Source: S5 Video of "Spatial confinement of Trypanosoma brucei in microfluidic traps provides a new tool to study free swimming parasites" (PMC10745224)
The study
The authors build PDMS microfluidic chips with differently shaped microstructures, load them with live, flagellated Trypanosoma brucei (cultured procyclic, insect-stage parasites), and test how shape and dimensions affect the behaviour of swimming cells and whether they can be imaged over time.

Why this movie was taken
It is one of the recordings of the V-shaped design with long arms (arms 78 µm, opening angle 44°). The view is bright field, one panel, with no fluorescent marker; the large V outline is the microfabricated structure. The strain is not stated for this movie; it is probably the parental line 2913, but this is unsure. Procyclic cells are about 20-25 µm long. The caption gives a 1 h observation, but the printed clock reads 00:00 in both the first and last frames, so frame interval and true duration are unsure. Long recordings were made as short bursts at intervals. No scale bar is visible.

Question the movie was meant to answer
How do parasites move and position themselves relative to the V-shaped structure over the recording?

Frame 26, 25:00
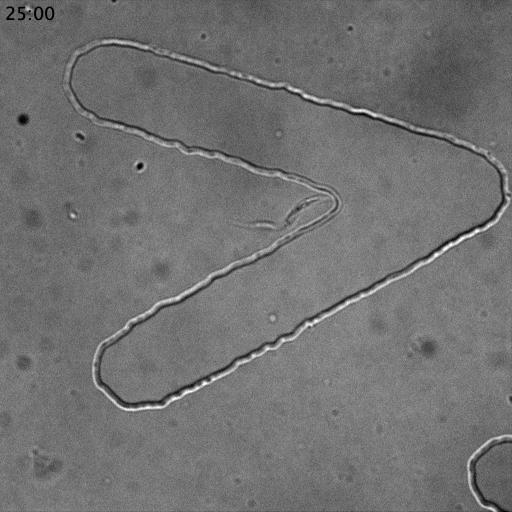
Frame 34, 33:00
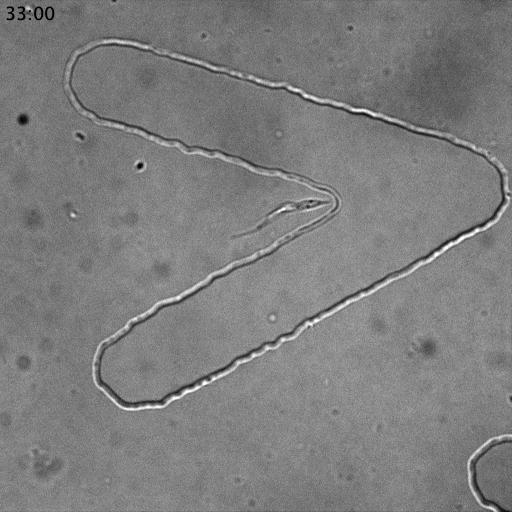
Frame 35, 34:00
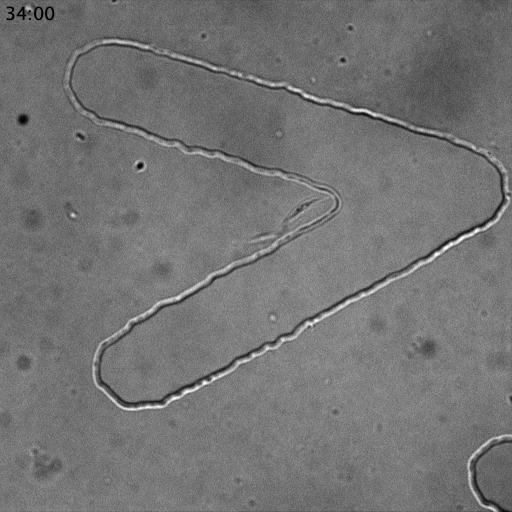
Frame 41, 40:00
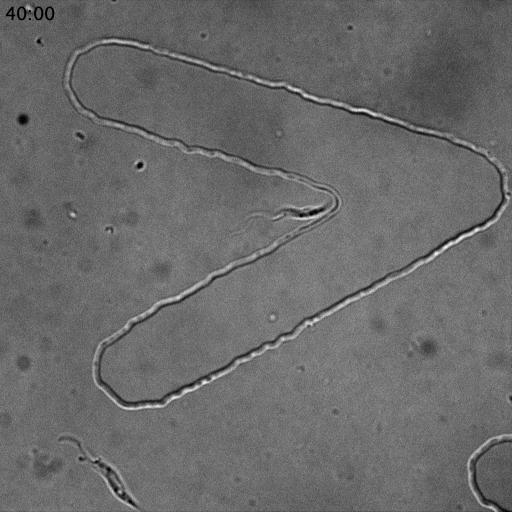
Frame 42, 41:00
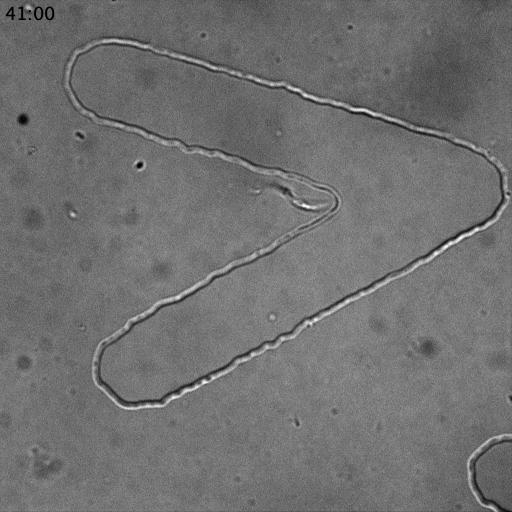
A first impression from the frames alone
A swimmer facing open medium is held by its rear for about 100 frames, slips off twice and returns. Seen: from frame 20 the rear stays at or near the apex while the front is repeatedly free in the notch (frames 34, 86, 90). The rear slips outward at frames 43-45 and about frame 60, then returns. Known: tip-to-base waves should pull a free cell out flagellum first. Inference: wedging alone does not explain the free-front frames, and a fixed anchor does not explain slip and return. Reversible or sliding posterior contact, or continual backward pushing into the corner, fits better. The flagellum is normally considered the adhesive structure of trypanosomes, so a posterior hold would be unusual if real.

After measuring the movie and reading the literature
Parasite sits tail-first in a corner
In one movie, one swimming trypanosome is found at almost every sample with its rear end in or near the corner of a V-shaped wall and its flagellum pointing out, slipping a few micrometres once and returning, a tail-first posture the authors already counted in about 40% of parasites.

The cause of the hold cannot be decided: beat direction and wall adhesion, the two tests the interpretation needs, cannot be run on these movies.

What is seen concerns one cell in one movie. Of 83 frames viewed by eye between 20 and 121, the tapered rear is in or near the apex in 79, clearly away in 3 and ambiguous in 1, with the free flagellum toward the open mouth wherever both ends are visible. On 48 wall-registered zooms the rear lies about 3-15 px from the apex in most. An automatic distance gave a larger median (22 px), but it also lost plainly visible cells and is not used.

The first reader's two slips become one. In frames 43-45 the rear sits about 29 px (roughly 6 um) down the lower arm, and it is back by 46-47. In frame 60 a thin line still runs from the bent body to the apex. The rear also roams between the lips of the corner, and a gap to the wall is visible in some frames, so contact is not shown. The body or front often lies along an arm (64-84, 91-121), and posture changes less with time (median correlation 0.745, then 0.94 and 0.965; a check, without an empty control). Sampling is sparse and its interval uncertain, so continuous holding is not proved.

My preferred inference is mechanical retention of a backward-pushing or alternately beating cell, about 55%. Before capture it lay rear-toward-apex on the lower arm, and the rear then appears about 90 px further in. Weak, slidable adhesion stays open at about 30%. One published number goes against active pushing: posterior contact is as frequent in PFR2 RNAi cells with poor motility, 41.4% against 42.7%.

The finding is already in the source paper. It reports 40.3% of 500 parental parasites persisting at the corner in 'reverse swimming', posterior nearest the corner, with a labelled example in Fig 7F and counts in Fig 7G-H, and its Discussion mentions a chip that may not be inert. Backward swimming among close-spaced pillars is known (PMC3499580), and T. carassii adheres by its posterior to glass with a free flagellum (PMC6759355), so a posterior hold is not without precedent.

Four other movies did not let me read which end faces the apex (0 of 4). What remains is one slip and return in one cell, a small detail of a reported behaviour.

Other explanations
1. Weak, slidable or reversible posterior adhesion to PDMS or glass, about 30%, untested. For: rear at apex in front-free frames; T. carassii attaches to flask and glass by its posterior (PMC6759355); the source says the chip may not be inert and might adsorb proteins; posterior share unchanged when motility is reduced. Against: the rear roams, slid along the wall, and shows a visible gap to the wall in some frames.
2. Drift or sedimentation pressing the cell inward, about 5%, not measured. Against: the source states no flow after the initial influx, and fixed cells entered far fewer traps than live ones (16.2% against 75%).
3. Cell with declining activity, simply lodged, about 8% as the main cause, more likely a contributor late. For: posture nearly constant in 91-121. Against: large posture changes in 20-64 and a moving flagellum in 66-82.
4. Artefact or ends misidentified, about 2%. Contrast and focus vary between frames, but the thin flagellum and granular body are clear in many.

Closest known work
Nearest: PMC10745224 (source, opened), same posture, same device, counted; what is left is one slip-and-return event in one cell. PMC6759355 (opened, passages): T. carassii attaches by its posterior to blood cells, flask and glass with flagellum free, and swims backward; another species, no corner. It weakens the claim that a posterior hold would be unusual for trypanosomes. PMC3499580 (opened, passages): T. brucei among close-spaced PDMS pillars or in collagen reverses to base-to-tip beats and swims backward, read there as avoiding entrapment rather than staying in a corner. PMC5570225 (opened, passages): procyclic cells in the tsetse fly reverse their beat and back out of clusters; no rear-held cell in the passages read.

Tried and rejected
Automatic rear-to-apex distance: nominally contradicts the eye reading (median 22 px, 7 frames at 15 px or less) but missed plainly visible cells, so it failed its own control. Flagellum-window correlations in a check are invalid: one window includes static wall, the other is mostly empty medium. Raw frame differences in a check do not show late quieting cleanly and are contaminated by focus changes at the wall. Wave direction: not measurable at this sampling. Posture jumps (19/20, 41-43, 59-61, 83-85) do not line up exactly with 20-frame bursts; no conclusion on splicing. The second slip (frame 60) is rejected as unproved.

